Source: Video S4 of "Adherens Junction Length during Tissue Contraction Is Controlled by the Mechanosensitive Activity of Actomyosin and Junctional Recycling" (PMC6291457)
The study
The authors use dorsal closure of the Drosophila embryo, in which the amnioserosa tissue contracts, to ask how cells control the length of their adherens junctions. They squeeze living embryos with a coverslip to stretch the amnioserosa cells, then lift the coverslip to release them, and also alter endocytosis or E-cadherin levels in other embryos.

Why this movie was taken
It belongs to the stretching experiments on otherwise wild-type embryos and follows a group of amnioserosa cells after the external stretch is released; another movie shows the same group before and during stretch. Green is myosin II (Sqh-GFP); magenta is E-cadherin-Tomato, marking the adherens junctions that outline the cells. Single merged panel, spinning-disk confocal. The printed clock runs from 0 to 1000 s over 51 frames, about 20 s apart if evenly spaced; time zero is presumably at or near release, but this is not stated. Scale bar 10 µm.

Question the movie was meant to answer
After an external stretch is removed, what happens over time to the cells' apical area and shape, their junctions, and the location of myosin, and how do neighbouring cells compare in timing?

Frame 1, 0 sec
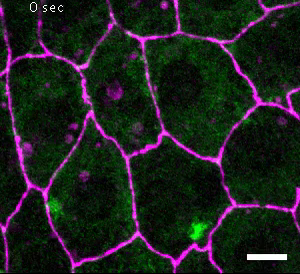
The amnioserosa is a thin sheet of large, flat cells covering the dorsal gap of the Drosophila embryo, and its contraction helps draw the flanking epidermis closed. E-cadherin-Tomato marks the adherens junctions joining the cells into a continuous sheet. In other studies of this tissue, myosin II assembles in pulses across the medial apical cortex every 1.5–6 min, and each apex shrinks and relaxes repeatedly (PMC4656187). When an apex shrinks, its junctions must shorten, by removing membrane and cadherin, or buckle. Releasing stretched cells tests how contractility and junction length readjust once the external load is gone.

At clock zero the cells are still broad, with most junctions nearly straight. The five best-framed cells cover about 2,640 µm², within the range of the same cells under stretch in the companion movie (about 2,500–2,820) and well above their size just before stretch (about 2,100). Myosin is mostly diffuse with faint enrichment along the junctions, much weaker than the lining seen late in the stretch. One central cell has a dense medial focus near its lower edge, and its left neighbour a weaker one against a junction. The junction beside the strong focus is kinked toward it, which suggests a local pull, though one frame cannot prove that. Contractility is therefore not synchronous across neighbours. Cytoplasmic E-cadherin puncta are probably endocytic compartments.

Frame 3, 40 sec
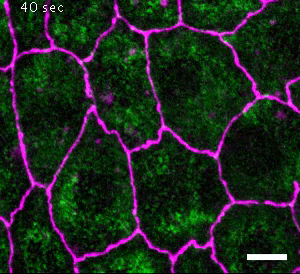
Myosin is leaving the cell margins and appearing across the medial apices before the cells have measurably contracted. Over 40 s the signal along the junctions falls by roughly a fifth while the medial signal rises by about a quarter. In the central cell the dense medial focus loosens into a broader, weaker patch, as when an actomyosin pulse disassembles, while the left neighbour's focus spreads into a medial band away from the junction. Fine myosin mesh also becomes visible across several surrounding cells, including the one below. This is probably early assembly of medial networks after unloading. The cytoplasmic E-cadherin puncta fade at the same time, so a more apical focal plane could explain part of it, and their fading is not evidence of endocytic turnover.

Apical areas change by 2% or less, yet a few junctions are wavier: the one between the left neighbour and the cell above it gains a sharper bend, suggesting that slack is appearing before junction length is removed. The kink beside the central focus persists as that focus disperses, so my local-pull reading is weakened; stored excess junction length is at least as likely.

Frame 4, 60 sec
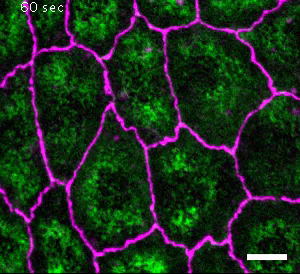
Medial myosin is reassembling across the group, and the apices are only just starting to shrink. In the central cell, the broad patch that reached toward the right-hand junction has condensed within 20 s into a compact cluster farther left. A second cluster has strengthened near the top of the cell, and a fainter arc runs along its right side. My reading of a pulse simply disassembling was therefore premature, because myosin was being rebuilt nearby.

The cell above and to its left gains a focus at its lower end, and the left neighbour's band now extends along its base. Neighbours are thus becoming active together but at different sites and strengths. The paler cell centres may reflect a nucleus-domed apex cut by the focal plane, which could also add to the general brightening.

The left neighbour and the upper-middle cell each lose about 3% of their area, the upper-right and central cells about 2%, and the border between the first two becomes slightly wavier, as the whole sheet shifts sideways. The onset of shrinkage thus coincides with network assembly rather than waiting for dense networks, although passive recoil would look the same at this size.

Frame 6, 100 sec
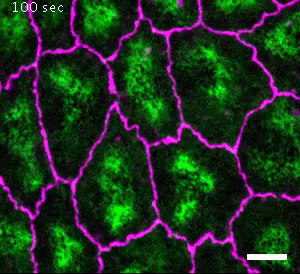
Most cells now assemble dense medial actomyosin networks at nearly the same time, and apical shrinkage deepens across the group. Between 60 and 100 s, myosin clears further from the cell margins and concentrates centrally. The left neighbour's ring closes into a thick band with a strong lower focus, the central cell's clusters join into an arc, and the three cells above them condense too. Inward network flow plus local recruitment probably explains this. A more apical focal plane could also fill the pale centres, but the cell below loses myosin meanwhile, so focus alone is unlikely to account for everything, and that cell is out of phase.

The left cell loses about 7% of its area in these 40 s, the upper-middle and upper-right cells about 5% and the central cell about 4%, while the upper-left cell hardly changes. Junctions respond by both shortening and buckling: the left cell's borders shorten along their contours by roughly 3–4% from 40 s, but their end-to-end distances fall more, and the borders it shares with the lower-left and upper-middle cells become wavy. Its border with the central cell stays straight. Part of the lost perimeter is thus left as slack. Passive recoil could still contribute, so myosin's causal role remains unproven.

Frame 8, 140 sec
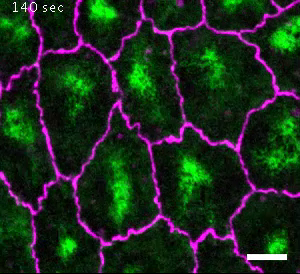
The medial actomyosin networks are now collapsing inward, and much faster than the apices shrink. In the left neighbour, the broad band with its strong lower focus narrows step by step into one central strip. The central cell's arc loses its separate lower cluster and compacts into a wedge in the upper half, and the cell above it condenses from a long band to one focus. Small cells around them form dense spots. This progressive convergence suggests networks pulling themselves together, though local myosin turnover probably contributes.

The stages differ: the upper-right cell's arc is already shrinking and dimming, the far-right cell is still gaining mesh, and the cell below stays myosin-poor. Such opposite changes argue against a focus shift as the sole cause.

The lower vertices move slightly toward the cells above, but apical area falls only a little and junction bends persist. Probably the networks are weakly coupled to the junctions, or the neighbours' simultaneous pulls partly cancel. The shared left–central border stays nearly straight, consistent with such balanced pulling.

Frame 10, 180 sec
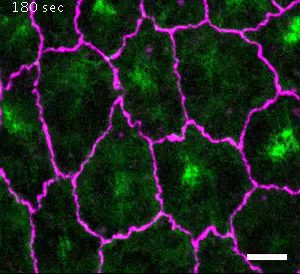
Most of the group now dismantles its medial actomyosin networks almost together, ending a pulse that assembled between about 60 and 100 s. Myosin fades largely in place in the left neighbour and the three cells above, leaving weak mesh, and the lower-right cell loses its compact focus entirely. Filament disassembly and release of myosin from the cortex probably explain this better than outward transport, because no bright network moves to the junctions. The narrowing I read at 140 s as collapse may therefore already have included disassembly.

The central cell lags, shrinking to a small, dimmer focus, while the far-right cell still condenses its mesh into a tighter cluster. This difference, with junctions still sharp, argues against bleaching or focus loss as the main cause.

Apical areas and junction bends hardly change: the cells neither keep shrinking nor clearly re-expand. Slack thus persists as medial myosin falls, so this pulse has not visibly been followed by junction straightening.

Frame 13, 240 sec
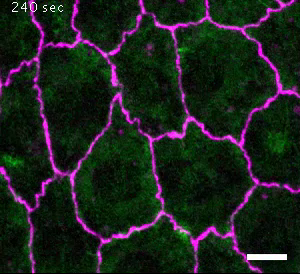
The group has now entered a nearly synchronous low-myosin phase, with its medial networks almost completely dismantled. The central cell's focus is faint by 200 s and gone by 220 s. The far-right cell stays compact until 200 s, then fades in place by 240 s, about 20–40 s behind. As the networks vanish, a fine myosin signal returns along the junctions and to the cytoplasm just inside them, back to about its level at clock zero. Filament disassembly with release into the cytoplasm and reloading of the junctional cortex would explain this better than transport of intact networks. The left neighbour's remaining diffuse signal surrounds a dark centre, probably the nucleus excluding cytoplasmic myosin.

The left and central cells regain about 4–5% of their area as their upper vertices move away from nearly stationary lower ones, consistent with modest relaxation without medial pull. Yet established bends persist, so this relaxation has not taken up the slack.

From 220 s, small myosin patches appear beside the upper-right cell's left junction and along the border between the central cell and the one below. They may seed new networks, but that is a guess.

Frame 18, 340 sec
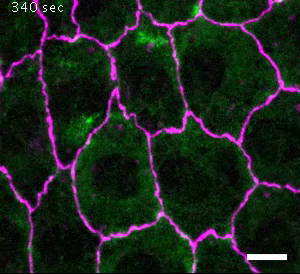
Synchrony breaks down: the upper-left and upper-middle cells rebuild myosin networks while the upper-right, left and central cells stay quiet. The upper-left cell assembles a mesh at its lower end from about 260–280 s. By 340 s its broad part dims, while a compact cluster persists near the border with the left neighbour. The upper-middle cell strengthens a patch at its upper end from 280–300 s. These off-centre sites suggest local assembly rather than inward flow. The upper-left apex shrinks by about 9% while the quiet central cell expands by about 7%, so even a small off-centre network can accompany real contraction, and area is exchanged between active and quiet cells.

The patches I guessed might seed networks did not: the one beside the upper-right cell's left junction fades. The one on the central–lower border peaks around 280 s, then largely disperses by 340 s, leaving that junction straighter. Local contraction, removal of slack or pull from its ends could explain this. Some junctions around the upper-right cell also smooth without strong adjacent myosin, whereas the bends between the left and upper-middle cells persist. Slack is thus being lost junction by junction, probably through tension or membrane removal, which these frames cannot separate.

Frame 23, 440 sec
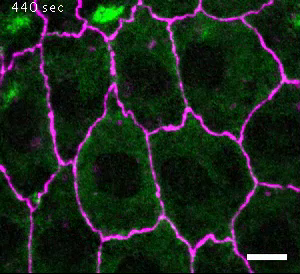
The post-release cells are now pulsing asynchronously. As the upper-left and upper-middle cells dismantle their networks by about 380–400 s, the small cell wedged above them starts its own. Diffuse mesh appears there at 380 s, thickens by 400 s, then condenses into a compact, very bright medial mass by 440 s. This suggests myosin recruitment followed by network contraction. Its lower-left vertex moves inward, but its stepped border with the upper-middle cell does not buckle further and, if anything, straightens slightly from 400 s, so this junction keeps pace with the shrinking apex or is pulled taut by it.

Two cells at the left edge also build foci, one from 380 s and one from about 400–420 s. The upper-left cell forms only a transient mesh on its right side and stays small, and the upper-right cell forms a weak focus, while the left and central cells stay quiet.

The quiet left, central and upper-right cells and the relaxing upper-middle cell expand by about 4–7% as upper-row vertices shift toward the newly active cell more than the lower ones do. Neighbour pull is plausible, though release of their own contraction may contribute. The notch between the left and upper-middle cells softens a little, while most other bends persist.

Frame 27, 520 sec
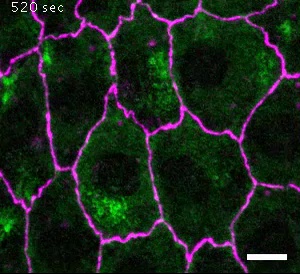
Activity passes to other cells: the wedged cell dismantles its bright network between about 460 and 500 s, as the left and upper-middle cells begin new pulses. After more than 240 s of quiet, the left cell assembles mesh between its dark nuclear region and lower border at 500 s, denser by 520 s. The upper-middle cell builds a band along its right side over the same time, and the upper-right cell a weaker mesh. Myosin appears as local speckles, suggesting recruitment before compaction. The central cell stays almost quiet, so synchrony is only partial.

The upper-middle cell has already lost about 7% of its area since 480 s, mainly as its lower-right vertex moves inward, so shrinkage starts while the network is still sparse. Its lower-left border keeps the same small steps and shortens slightly without further buckling. The left cell's bowed lower-left junction flattens from about 500 s, consistent with inward pull. The upper-left cell carries only a small focus by its left junction and expands by about 9% from 440 s, probably stretched by its neighbours. A small myosin focus near a vertex of a left-edge cell peaks around 460–480 s, then disperses without lasting junction straightening.

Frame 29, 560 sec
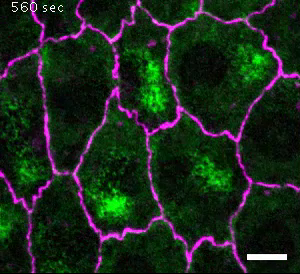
Four adjoining cells now pulse nearly together, restoring partial synchrony. The left cell's mesh condenses into a dense medial mass, the upper-middle cell's band strengthens into two merging clusters away from its right junction, and the upper-right cell's mesh thickens. The central cell joins at 540 s and is dense by 560 s, so what I called near-quiet at 520 s was a lag of about 20–40 s. Growing signal alongside compaction suggests that recruitment and network contraction overlap. The upper-left cell stays quiet as its small focus disperses, and is stretched by a further 9% or so.

The upper-middle cell narrows by about 1.5 µm as both side borders move inward, losing about 13% of its area; the left cell loses about 8%. Its right border bows toward its network while the upper-right cell shifts with it and shrinks only about 3%, probably because the stronger puller wins at a shared junction. The central cell's right vertices also move in. Junctions shorten measurably as these apices contract: several borders of the left and upper-middle cells lose about 3–8% of their contour in 40 s and remain nearly straight, while the left–central and upper-middle–upper-right borders become slightly wavier. Shortening thus absorbs most of the change here, with slack as a remainder.

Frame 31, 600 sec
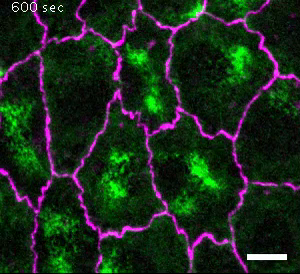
Contraction is now reaching the apices and spreading outward to cells that had been quiet. The central and upper-right cells compact their meshes into dense bars that move away from their right junctions. Their right vertices follow by about 1 µm while the opposite borders barely retreat or move inward, so both apices narrow, consistent with coupling between medial networks and junctions. The upper-right cell, mostly displaced earlier, is now shrinking itself.

Networks also remodel: the left cell's mass thins as myosin builds farther up, and the upper-middle cell's clusters pull apart rather than merge, correcting my 560 s reading. Local turnover probably accompanies flow.

The far-left and lower-left cells assemble mesh, and their shared lower vertex moves inward toward the lower-left cell by 1–2 µm. The border between the left and lower-left cells crumples as both become active, probably because its end-to-end distance falls faster than junction membrane is removed. The upper-left cell remains quiet, so synchrony is regional.

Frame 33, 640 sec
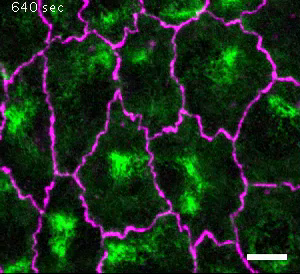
Contractile activity is passing to neighbouring cells, and the balance of pull at shared junctions shifts with it. The upper-middle cell dismantles its lower cluster by 620 s and much of its upper one by 640 s, and regains about 10% of its area as its right border moves back toward the still-active upper-right cell. This reversal supports the idea that the stronger puller wins, though elastic recoil may contribute. Its lower-left border lengthens and becomes wavier, so relaxation adds contour rather than using up slack.

The border between the upper-right and central cells, pulled from both sides, now folds into a deep zigzag. Its ends have approached by well over 1 µm since 560 s while its contour has not shortened, the clearest case here of apices shrinking faster than a junction.

The upper-left cell ends its quiet, assembling mesh at its upper right while its left border moves inward by about 1 µm. The lower-left cell condenses its mesh into a dense column. The long-inactive cell below builds a strong mass beside its upper-left corner, and the far-right cell forms a band. The left cell compacts its myosin upward, while the central cell's bar weakens as its lower cluster strengthens, suggesting network remodelling through local turnover.

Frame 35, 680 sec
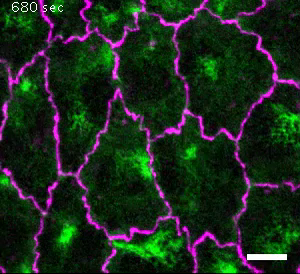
The pulse that spread through the central group is ending, and contraction is now strongest in the cell below. Myosin there spreads from the corner into a dense band, and its upper-left corner is drawn inward by nearly 2 µm, while the lower-left cell, although still condensing its own network, is stretched toward it. The border between the left cell and the cell below becomes more stepped as its ends approach. A dominant pull from below probably outpaces junction removal here.

The left cell's myosin shifts from the centre to its right junction, strengthening there as the central part fades. Because both sites coexist partway through, asymmetric turnover could contribute as much as flow. That border hardly bends.

The central and upper-right networks shrink to small foci. The central cell widens slightly, but the upper-right cell's left border still moves inward as the upper-middle cell re-widens, so relaxation is uneven. The far-left cell loses its main mass, while the upper-left cell narrows about 1 µm further despite only patchy myosin.

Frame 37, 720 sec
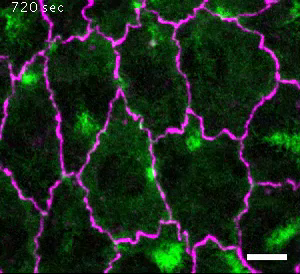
The central group is entering another quiet phase, while the cells around it compact their own networks. The cell below condenses its band into a rounded mass, withdrawing myosin from the upper-left corner. Its upper border moves about 1 µm inward with that corner, elongating the relaxing left cell. The lower-left cell loses most of its myosin within 20 s. The far-right and lower-right cells draw their meshes into bars, and the central cell's upper-right vertex shifts about 1 µm toward the far-right cell. The left and central cells regain about 4–5% of their area, consistent with falling resistance and neighbour pull.

The upper-left cell swaps its upper patch for a denser lower one, and its lower left side keeps moving inward, so its contraction may be self-driven.

Myosin is also starting to load onto junctions. The left cell's band collapses into a small focus on its border with the central cell, and from 700 s fine foci appear at the steps of the left–upper-middle border and at the vertex above. Both borders lengthen by 0.5–1 µm meanwhile, so this myosin is not yet shortening them; it may be a remnant of the pulse or a response to stretch. The central cell's last focus approaches its upper border. The stepped lower border of the left cell stays buckled.

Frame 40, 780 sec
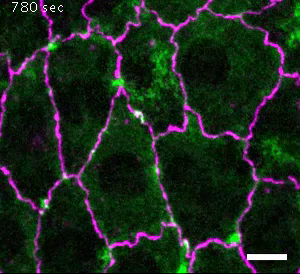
The medial networks outside the central group are now being dismantled, while myosin accumulates along junctions and at vertices. The junctional signal around the central group has risen by about a third since 680 s, brightest at the left–upper-middle–upper-left vertex and along the left–upper-middle and left–central borders. The upper-left, far-right and lower-right cells lose their networks largely in place. The cell below instead shifts its mass against its right junction by 740–760 s and narrows it to a strip, suggesting network flow or asymmetric turnover. The central cell loses its upper focus but builds a compact one in its lower-right corner from 760 s. The left–upper-middle border is now almost straight because its ends have moved apart with little change in contour, so its myosin may respond to tension as much as create it.

Only the upper-middle cell clearly renews a medial network: mesh thickens along its right side from 740 s, its right border moves inward by about 1 µm, and its area falls by about 9%.

The quiet upper-right, left and central cells expand by about 9, 7 and 3%. The central cell's lower right junction and the left cell's lower-left junction straighten, so re-expansion probably takes up slack there. Bends in the left cell's lower border persist, so recovery is junction-specific.

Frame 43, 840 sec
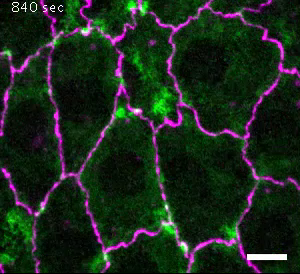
The upper-middle cell completes another pulse's assembly and contraction while its quiet neighbours stay expanded. Its mesh spreads down from the right side at 800 s, then converges into a compact lower-right cluster by 840 s, probably through flow plus local recruitment. Its area falls by about 12% as its right border and lower vertices move inward by about 1–1.5 µm while its left border holds, so coupling is strongest near the cluster. Its lower border kinks upward into a tighter fold; this junction both loses about a tenth of its visible contour and stays the most buckled in the group, so shortening and folding proceed together. Overlapping membrane in the fold may hide some of its length.

The upper-right cell widens slightly, and its angular lower border smooths. The left cell's lower border also partly smooths as its ends separate by just under 1 µm, so slack that survived earlier relaxation now yields to stretch.

New foci form in the left cell's upper tip and around its lower-right corner. The vertex focus above fades and the central cell's corner focus loosens, so these are short-lived assemblies, although myosin along the junctions overall stays high. A bottom left-edge cell builds dense mesh and draws its nearest vertex inward by about 1 µm.

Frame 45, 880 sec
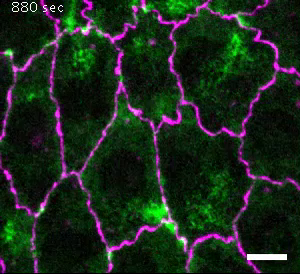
Contraction passes from the upper-middle cell to its neighbours. Its cluster tightens at 860 s, then fades largely in place to a diffuse patch by 880 s, yet the folded lower border persists, so losing myosin does not release that slack. The upper-right, central and upper-left cells meanwhile begin assembling mesh at 860 s, denser by 880 s, a partly synchronous restart about 320 s after the upper-right and central cells' previous pulse. Scattered speckles suggest local recruitment before compaction.

The upper-right and central cells already narrow by about 1–1.5 µm, mainly as their right vertices move inward, and the upper-right cell's lower right border becomes more jagged. The upper-left cell's left border moves the opposite way, so drift alone cannot explain this convergence.

The left cell's corner focus grows into a dense mass while its upper-tip focus disperses. The far vertex of its lower border approaches by about 1 µm, plausibly through local pull. That border shortens along its contour by about as much and becomes no wavier, so here junction length keeps up with its ends while its old steps remain.

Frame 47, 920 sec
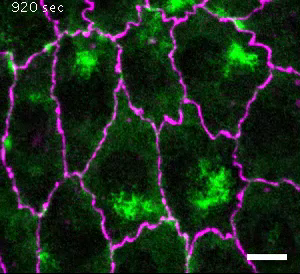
Four cells now contract as a near-synchronous group, and their medial networks narrow the apices from both sides. The upper-right and central cells condense their meshes into dense masses while signal rises, so recruitment and compaction overlap. Their right vertices move inward by about 1.5 µm and their lower left vertices move the opposite way by up to 1 µm. This convergence favours active contraction over drift. The upper-left cell also compacts its mesh but narrows little, so myosin density alone does not set shrinkage.

The left cell first extends mesh from its corner mass, then loses the corner part. The mass I described at 880 s was therefore probably an early, off-centre stage of a medial pulse.

Junctions again lag: the left cell's lower-left border, straight by 780 s, bows inward and crumples, and the central cell's right border becomes more jagged. The quiet upper-middle cell widens slightly with its fold intact. A small focus also appears beside the far-left cell's left junction as that border moves inward.

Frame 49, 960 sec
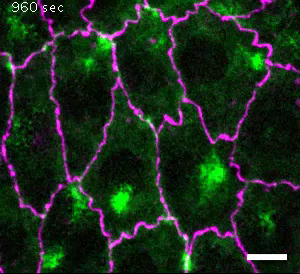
The left and central cells compact their medial networks and the upper-right cell passes its peak, while the lower-left cell starts a pulse that shifts the balance of pull at their edges. The left cell's mesh condenses into a rounded mass mostly within 20 s, with only about 2% area loss. The central cell's arc becomes one cluster with a thin myosin strand reaching toward its upper border, whose V-shaped kink points at it, consistent with local coupling; its apex is smallest at 940 s. The upper-right network shrinks against its right junction, which kinks more sharply there, but the cell as a whole re-expands by about 3% after 940 s, so the remaining focus deforms that junction without holding the apex contracted.

The lower-left cell builds mesh at its upper-right corner and condenses a second focus lower down. Its short border with the upper-left cell moves inward by 1–2 µm and its ends draw closer by about 1 µm, plausibly through this pull. The left cell's lower-left border, contested by both cells, becomes more stepped.

The upper-left cell loses most medial myosin as a patch forms at its upper-right corner. Myosin also strengthens along the left–upper-middle border and the right border of the cell below without clear shortening.

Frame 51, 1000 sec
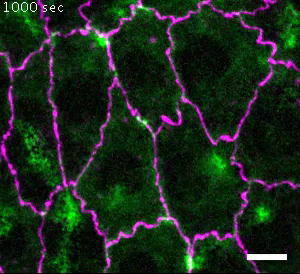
The left, central and upper-right cells end their pulse together, and the pull passes to the cells around them. The upper-right network disappears and the left cell's mass fades in place to a diffuse patch, so disassembly probably dominates. The central cell lags, its cluster shrinking toward the upper border as the strand is lost; that border's kink persists.

The relaxing cells widen by roughly 1 µm toward active neighbours. The lower-right cell compacts its mesh as the border shared with the central cell moves toward it, while a network condenses beyond the upper-right cell's outward-moving right border. The lower-left cell builds a dense upper mass as its lower focus disperses, drawing its upper and right borders inward. The far-left cell assembles a long mesh from 980 s with little shrinkage yet.

Myosin strengthens along the left–upper-middle border without clear shortening. The upper-middle fold and the left cell's stepped lower border also survive, so at 1000 s contractility is cycling but junction length remains unevenly adjusted.

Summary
Amnioserosa cells contract their apices with transient medial actomyosin networks that pull on E-cadherin junctions, while neighbours pull on the same junctions. At 0 s the cells are still as broad as under stretch, many junctions are nearly straight, and myosin is mostly diffuse with faint junctional enrichment. By 100–140 s myosin has left the margins and most cells assemble and condense medial networks almost together; the five central apices lose about 9% of their summed area and junctions become wavier. The networks are dismantled by 180–240 s, and a weak junctional signal returns.

Activity then becomes staggered (260–500 s), and the summed area recovers. Regional pulses follow around 540–660 s and 860–960 s, each shrinking the group by about 10%, with activity passing to surrounding cells between and after them. Individual apices lose or regain about 5–20% while quiet neighbours expand, so much of the shape change is reversible and depends on which cell pulls harder. From about 700 s myosin also builds up along junctions and at vertices, and it stays there during the last medial pulse.

By 1000 s, in mid-cycle, the upper-left and upper-middle cells are about 8–10% smaller than at the start, the left and upper-right cells about 4–6%, and the central cell nearly unchanged. Several borders remain buckled.

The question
The movie answers this partly. After release, apical area changes by modest, partly reversible pulses rather than steady collapse. Junction contours shorten and lengthen with the apices, often by 5–12%, and the unmatched part appears as waviness. In the first pulse the left cell's borders shortened about 5% along their contour but 7% end to end. The upper-right–central border instead folded with no shortening (560–680 s), and the central–upper-middle border stayed folded to 1000 s. Fine ripples may be missed, so the lag is a minimum. Myosin moves from margins to medial networks (0–100 s), partly returns (200–300 s), and is clearly junctional from 740 s. Neighbours are nearly synchronous at first (100–240 s), staggered by 340–500 s, then regionally synchronous.

The companion movie shows the same cells covering about 2,100–2,650 µm² before stretch and 2,500–2,820 µm² under it, with strong junctional myosin late in the stretch. After release they cycle between about 2,360 and 2,680 µm², so they do not regain the small size (about 2,100) they had just before stretch. The study's averaged map of released wild-type cells also goes from junctional to medial and back to junctional myosin, so the first shared pulse is probably a response to release. The moment of release is still not printed, and one group cannot prove the cause.

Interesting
1. The left–upper-middle border straightens between about 660 and 780 s because its ends move apart at nearly constant contour, and myosin loads onto it over the same period. By 1000 s it is about 1.5 µm longer and still rich in myosin. This fits recruitment to a taut junction better than removal of slack, but other borders show no consistent link between straightness and myosin. Laser cutting would help.

2. The central–upper-middle border develops a persistent fold, deepest around 800 s and again at 960 s, that survives loss of nearby medial myosin. It may store junction where removal is slow, although overlapping membrane could exaggerate its brightness and hide length. I am moderately confident. E-cadherin photobleaching, membrane labelling and endocytosis block would test this.

3. The left, central and upper-right cells pulse together in all three rounds (medial myosin correlation about 0.8–0.9 after 200 s), while the upper-middle cell follows its own schedule. Mechanical coupling or a shared signal could align them, but three rounds are few. Shrinkage is fastest roughly 40 s before medial myosin peaks, so assembling networks seem to contract the apex more than dense ones. Cross-correlation across many unstretched and released embryos, plus local optogenetic Rho activation, would test both.

